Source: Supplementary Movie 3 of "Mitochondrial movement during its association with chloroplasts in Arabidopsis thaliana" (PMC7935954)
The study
The authors use confocal laser-scanning microscopy to film mitochondria in mesophyll cells of Arabidopsis thaliana, track them one by one, and measure how far, how fast and in what direction they move. They use drugs against the cytoskeleton to test what the movement needs.

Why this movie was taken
It is the microtubule test. The cell is a protoplast (a cell with its wall removed) from a leaf of a transgenic plant, treated with oryzalin, which disrupts microtubules (methods: 10 µM for 1 h in the light, then washed). Other protoplasts were given DMSO alone or the F-actin-disrupting drug cytochalasin B. Green is Citrine fluorescent protein carrying a mitochondrial targeting sequence, so it marks mitochondria; magenta is chlorophyll autofluorescence and marks chloroplasts. Single panel, without drawn trajectories. Frames are 250 ms apart, with the pinhole opened wide to follow mitochondria in depth; the clock at top right runs from 0.00 to 29.75 s. Scale bar 10 µm.

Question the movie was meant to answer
How do mitochondria behave over 30 s in a cell whose microtubules have been disrupted?

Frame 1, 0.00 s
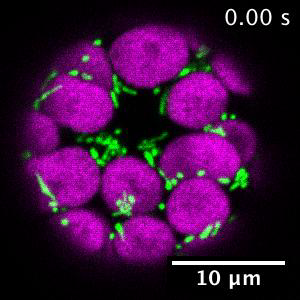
This is a leaf mesophyll protoplast about 20 µm across, and its chloroplasts, roughly 5-7 µm long, crowd the thin layer of cytoplasm under the plasma membrane. The dark, organelle-free centre is probably the large vacuole, which confines the mitochondria to narrow cytoplasmic channels. Citrine marks these mitochondria as separate dots and short rods lying in the gaps between chloroplasts and along their edges. Those that seem to lie on a chloroplast may be above or below it, since the open pinhole merges depths.

In other plant cells, mitochondria travel mainly on actin filaments, driven by class XI myosins and carried by the cytoplasmic streaming these motors generate, while microtubules are thought to influence positioning and pausing. Mitochondria near chloroplasts are well placed to exchange metabolites, for instance in photorespiration. Oryzalin binds tubulin and blocks its assembly, so the test is whether transport persists without microtubules. Neither cytoskeleton is labelled here, so their state must be inferred from the treatment.

At the start, the cell is rounded and its chloroplasts are well defined. Its mitochondria remain spread around the cell, some in dense clusters bordering the vacuole and others alone. Whether clusters are anchored or simply crowded, and which mitochondria are moving, one frame cannot tell.

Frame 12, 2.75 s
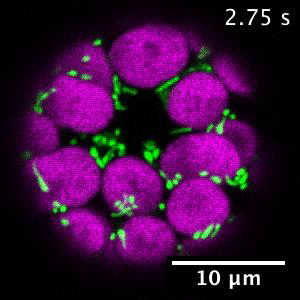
Some mitochondria still make directed runs after oryzalin, while many of their neighbours hardly move. One rod leaves the cluster bordering the vacuole and slides lengthwise along a chloroplast's edge, covering about 2 µm. It goes most of that distance in the first 1.5 s, at roughly 1 µm/s, then slows. In the last second, another mitochondrion slides nearly 2 µm through the gap between two chloroplasts toward the vacuole. It looks longer as it goes, from stretching or from tilting into the focal plane.

Chloroplasts and several solitary mitochondria stay put, so neither cell drift nor uniform bulk flow explains these runs. Their straightness and change of speed suggest myosin pulling along actin, perhaps with local streaming, although neither is visible here. The clusters rearrange and one loses a member, so at least some are loose associations; the group over the lower-central chloroplast largely holds its place, perhaps tethered or confined. Microtubules thus seem dispensable for short runs, provided oryzalin worked.

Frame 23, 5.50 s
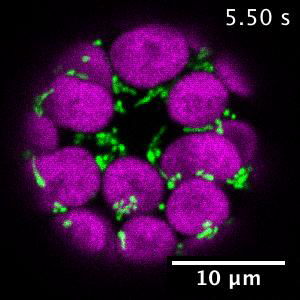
Mitochondria keep making short, independent runs broken by pauses, and neighbouring routes carry them in different directions. The rod that left the cluster bordering the vacuole rests until about 3.25 s, shifting by less than 0.1 µm. It then resumes the same outward course along the large right-hand chloroplast, creeping about 0.4 µm by 5 s. By 5.5 s it meets a short mitochondrion in the gap between the right-hand chloroplasts; contact, overlap and fusion look alike here. A stop and restart along one line would fit myosin releasing and re-engaging the same actin track, though weak local flow could do the same.

Meanwhile, the rod between the two upper chloroplasts continues inward about 2 µm at 0.7-0.9 µm/s, others trailing it. Its tip enters the dark centre, probably within a cytoplasmic strand or beside the tonoplast. Outward creep in one gap and inward runs in another argue against a single stream through the cell. From the lower cluster, a thin mitochondrion extends more slowly and nearly stops by 5 s, its base still among its neighbours, perhaps tethered there.

Chloroplasts and many mitochondria remain in place, so any drive is local.

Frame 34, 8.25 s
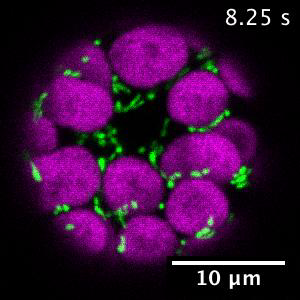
Without working microtubules, presumably, this cell still moves its mitochondria in brief bouts that end beside other mitochondria. The rod crossing the dark centre advances about 1 µm in the first second, then slows to a stop beside a mitochondrion at the opposite chloroplast; its trailing part is now forked, probably two mitochondria side by side.

The thin mitochondrion from the lower cluster creeps less than 1 µm, and by 7.75 s a gap separates it from its neighbours. Any tether was therefore temporary, unless its middle left focus.

Between the two right-hand chloroplasts, the contacted short mitochondrion swings outward, forming with the rod a continuous arc along the chloroplast edge. Fusion remains unproven.

The group I described as holding its place, over the lower-central chloroplast, is loosening and sends out a thin extension. Nearby, a mitochondrion appears at about 6.5 s and lengthens, probably rising from another depth. Chloroplasts remain still, so transport stays local, consistent with actin and myosin.

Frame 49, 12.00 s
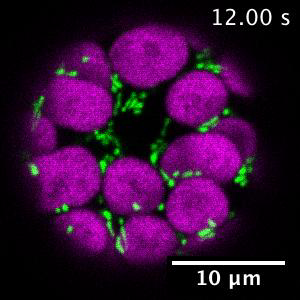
Mitochondria now converge on one spot, so transport without microtubules can gather them as well as disperse them. Several advance inward from the gap between the top and upper-right chloroplasts, following the same route as the earlier rod, covering roughly 3 µm at about 1 µm/s. By 10 s they form a chain with the forked pair; by 12 s the group has compacted and moved on toward the left chloroplast, leaving the gap nearly empty. One organelle after another taking the same path in the same direction suggests a cytoplasmic strand with a shared actin track, though local inward flow or strand movement could do the same. The pile-up at its inner end may mean that the track ends or changes depth there.

Between the right-hand chloroplasts, the arc breaks up: two mitochondria overlap side by side and a third dot separates, so the earlier contact was probably not fusion.

The group over the lower-central chloroplast disperses, leaving one mitochondrion in place by about 10 s. Nearby rods align in the gap between the two bottom chloroplasts, perhaps guided by it or by a shared actin track. Chloroplasts barely move.

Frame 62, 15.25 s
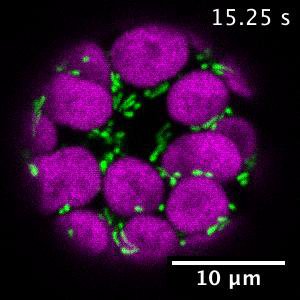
Inward traffic through the gap between the top and upper-right chloroplasts resumes, so its emptying at 12 s was only a pause. From about 12.5 s, a mitochondrion leaves the outer group as a long, thin, dim thread. Its front advances about 1.2 µm in the half second to 13.25 s, roughly twice the usual run speed, though movement into focus may exaggerate this. Its rear comes free by 13.75 s; the organelle then shortens and brightens while the rear catches up. Perhaps myosin pulled the front first, stretching the organelle against its attachment.

Between 13.25 and 14 s, a dot from the central group moves about 0.7 µm outward to meet it. This is the first clear outward step on a route that had carried only inward traffic, and it suggests opposing actin tracks or local flow. The rest of that group separates into short rods, so the convergence was temporary crowding, not lasting fusion.

Between the right-hand chloroplasts, the overlapping mitochondria slide out again into a line. At the bottom, overlapping rods curve together along the chloroplast, forming a hook; the curved cytoplasm probably guides them. Chloroplasts and several mitochondria stay nearly still, so movement remains selective despite oryzalin.

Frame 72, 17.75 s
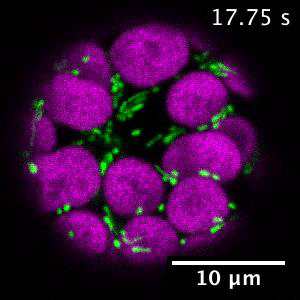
Mitochondria join one group while leaving others, so transport after oryzalin keeps remixing neighbours. Those below the top chloroplast move inward about 1.6 µm at roughly 1 µm/s. By 17 s they touch the central group, where they now outline a loop; contact or overlap is as likely as fusion.

Beside the large right-hand chloroplast, an elongated bundle turns and resolves into two rods. One lies along the chloroplast near the right-hand gap, while the thinner slides toward the cell centre from about 17 s, perhaps on different actin tracks. A short mitochondrion leaves the cluster above the lower-central chloroplast, creeping at first, then reaching about 1 µm/s after 17 s. That burst into the dark centre suggests myosin engaging actin in a cytoplasmic strand, though local flow could also carry it.

A much slower process runs along the outermost left-hand chloroplast: a mitochondrion has been sending out a thin extension that lengthens steadily at about 0.2 µm/s, and its tip is now within about 1 µm of a rounded neighbour. Such thin outgrowths, called matrixules, are known from other Arabidopsis cells, where stretching by moving ER can produce them (PMC4585081).

At the bottom, the hook separates into several bodies. Chloroplasts remain nearly still.

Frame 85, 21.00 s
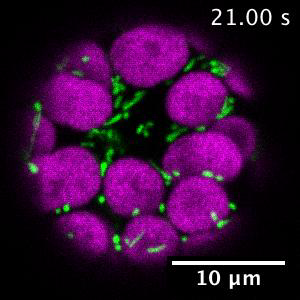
Mitochondria in this oryzalin-treated cell now turn, bend and separate as well as travel. From about 18 s a thin rod slides outward from the central loop into the upper gap, drawing out into a faint line that separates from the group by 19 s and fades, probably leaving focus. It travels against the earlier inward traffic, so this route now carries mitochondria both ways, as opposing actin tracks or changing local flow would allow. The remaining bodies outline a second, smaller ring around 19.5 s, which opens into oblique rods by 21 s, one reaching along the left chloroplast; both rings were short-lived.

The short mitochondrion that burst into the dark centre has nearly stopped, pivoting as it shifts about half a micrometre. The thin rod from the large right-hand chloroplast creeps at first, curves into an arc by 19.5 s, then swings beside it. By 21 s this rod is short and bent, though tilt or a second mitochondrion could look the same. Perhaps its leading end was held while the rest was pushed by myosin or local flow.

Between the bottom chloroplasts, a chain creeps outward, while a separate body at the gap's inner mouth sharpens into focus. From the outer group near the top, a rod starts inward again. Chloroplasts and several paired mitochondria hardly move, so the drive remains local.

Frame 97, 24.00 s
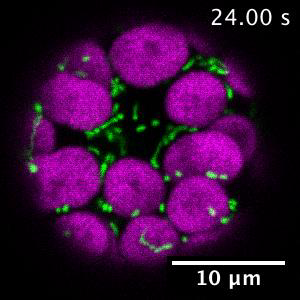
Oryzalin-treated cytoplasm still carries mitochondria both into and out of the central region, again as sudden bouts. A thin mitochondrion reaching from the three-chloroplast junction below the large right-hand chloroplast hardly advances until 22 s. It then pulls free, leaving a dot behind, and bends around that chloroplast's inner edge at about 1 µm/s. By 24 s it meets the group there in a continuous arc. Release from a tether followed by myosin pulling along actin would fit, but the dot could be a neighbour left behind rather than a fission product, and the arc could be contact.

From about 23 s, a dot leaves that same group for the dark centre, while a rod separates from the bodies there toward the top. Meanwhile the bundle from the right-hand gap slides about 1.5 µm along the outer edge of the upper-right chloroplast toward the outer group, much more slowly, at about 0.5 µm/s. Such diverging paths and speeds weaken bulk flow as the sole drive.

At the outermost left-hand chloroplast, the tip of the thin extension reaches the rounded neighbour by about 23.5 s; touching is not proof of fusion. On the bottom chloroplast, separate rods realign into a hook. The rod I saw starting inward from the outer group makes little net progress, and chloroplasts remain nearly still.

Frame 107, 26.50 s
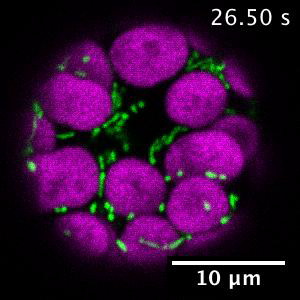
The cell now sends mitochondria from the central region outward, so transport after oryzalin still delivers them into the chloroplast gaps. A rod slides from the end of the long bundle along the upper-left chloroplast, separates between 25.25 and 25.75 s, and enters the gap between left-hand chloroplasts after about 2.5 µm. It was probably an overlapping neighbour, though fission is possible. Below, another rod slips between the lower-left and lower-central chloroplasts, and a thin mitochondrion swings into line behind it. Such single-file order suggests a shared actin track, with the narrow cytoplasm as a guide.

In the dark centre, one dot closes about 0.7 µm on another by 24.75 s. From about 25 s the two shift together by about 1.4 µm within a second and nearly stop. Moving as a pair after meeting suggests one strand or local flow carrying both. The rod ahead of them fades toward the top, probably leaving focus.

On the bottom chloroplast, the hook opens into a line reaching the neighbouring dot by 26.5 s; contact cannot be told from fusion. Chloroplasts remain nearly still.

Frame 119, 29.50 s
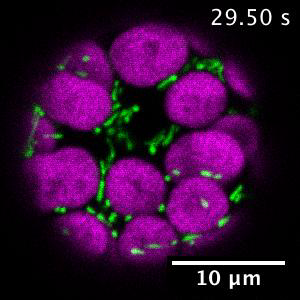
Mitochondria are still starting new runs as the movie ends, so 30 s of filming shows no sign of transport dying away. Around 28 s a rod emerges from the outer group and slides about 2 µm inward beneath the top chloroplast, at roughly 1.3 µm/s, probably pulled by myosin along actin.

At the outermost left-hand chloroplast, the rounded mitochondrion reached by the thin extension now moves about 1.5 µm along it toward the sending organelle, mostly after 28 s, dimming as it goes. A shortening link could draw it, but it may simply follow the same track and leave focus, so neither pulling nor fusion is shown.

In the gap between the lower-left and lower-central chloroplasts, the file of rods I saw entering creeps outward only about half a micrometre, while at its inner mouth a thin mitochondrion extends toward the central cluster. Just outside, another group fans into a 3 µm line along the neighbouring chloroplast by 29 s, then looks like separate pieces, so overlapping neighbours are likelier than one organelle.

The arc on the right straightens and resolves into separate rods, and the bottom line also breaks up, favouring contact over fusion at both sites. Chloroplasts barely move. Microtubules therefore seem dispensable for these runs, but judging any change in speed or direction needs the DMSO cells.

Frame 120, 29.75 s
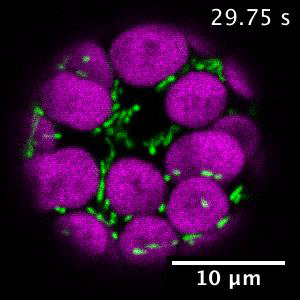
The mitochondria make no clear new move in this last quarter second. At the roughly 1 µm/s of their faster runs, they would cover only about 0.25 µm, close to the resolution limit. The rod beneath the top chloroplast shifts inward by about 0.2 µm at most, compatible with its run continuing but too little to prove it. The file between the lower-left and lower-central chloroplasts, the central cluster and the chloroplasts all hold their places, so the cell ends with the same mix of resting and possibly moving mitochondria.

The cell was filmed after an hour in oryzalin and a wash, so some microtubules could have survived or regrown. With that caveat, microtubules seem dispensable for these bouts. That actin and myosin drive them remains an inference, which the cytochalasin B cells can test.

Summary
In this oryzalin-treated mesophyll protoplast, mitochondria move in the thin cytoplasm between nearly immobile chloroplasts and the dark central region, probably vacuole crossed by cytoplasmic strands. They alternate rests with runs of about 1-3 µm at roughly 1 µm/s, and some creep more slowly. By 2.75 s a rod leaves a cluster while neighbours stay; it pauses and resumes outward by 5 s. Others enter the centre through the upper gap, and around 10-12 s several converge there. The same route carries a dot outward at 14 s and a thin rod outward at 18-19 s. The clump over the lower-central chloroplast loosens by 8.25 s and is reduced to a single body by about 10 s. Mitochondria cross the central region from 17 s, enter chloroplast gaps around 25-26 s, and begin a new inward run at 28 s. Groups form and come apart throughout, so most joinings were probably contact or overlap. In other plant cells, class XI myosins drive such transport along actin, directly or through streaming (PMC3402901). The selective, two-way runs here fit that mechanism, but neither component is labelled.

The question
The movie answers the question partly. After oryzalin, mitochondria stay mobile for the full 30 s: some make brief directed runs, pause, cluster and disperse, while others hardly move. The runs by 2.75 s, convergence at 10-12 s, burst at 17-17.75 s, arc at 22-24 s and late run at 28-29.5 s show this. Intact microtubules therefore seem dispensable for runs. The study's other movies support this: over 20 s the mitochondrial pattern keeps a correlation of about 0.25 here and 0.49 in the drug-free protoplast, but 0.94 in the cytochalasin-treated one, where mitochondria nearly hold their places, much like those in a fixed cell (0.98). Large displacement thus survives oryzalin but not cytochalasin, which points to actin. These are single cells, so they cannot show whether oryzalin changed speed, range, direction or pausing. Loss of microtubules was not verified, and depth movement is hidden. In Arabidopsis root hairs, oryzalin left fast mitochondrial runs but lengthened pauses and also rearranged actin (PMC2694364), so subtler or indirect effects remain possible.

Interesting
1. Along the outermost left-hand chloroplast, a mitochondrion slowly sends out a thin extension at about 0.2 µm/s from about 4 s. It has not yet reached its rounded neighbour at 17.75 s, touches it by about 23.5 s, and from about 26.5 s that neighbour moves about 1.5 µm along it and dims. It could be a matrixule stretched by moving ER (PMC4585081), or a thin mitochondrion sliding past. Confidence is high for the growth, low for a shared matrix or for pulling. Photoconverting the matrix at one end, with labelled ER, would test whether it spreads.

2. A few mitochondria, including one over the chloroplast at the upper-left edge and one beside the lower-central chloroplast, move less than 0.2 µm in 30 s while others run nearby. They may be tethered to chloroplasts, peroxisomes or ER, or simply lie off active tracks. Confidence is high for the stillness, low for tethering. Optical tweezers with labelled organelles and actin could separate these.

3. The clump over the lower-central chloroplast disperses, whereas central groups keep reforming. Actin-track layout may set where mitochondria gather, though departures in depth could mimic dispersal. Confidence is moderate for dispersal, low for cause. Fast volumetric imaging with Lifeact, with and without myosin inhibition, would test it.

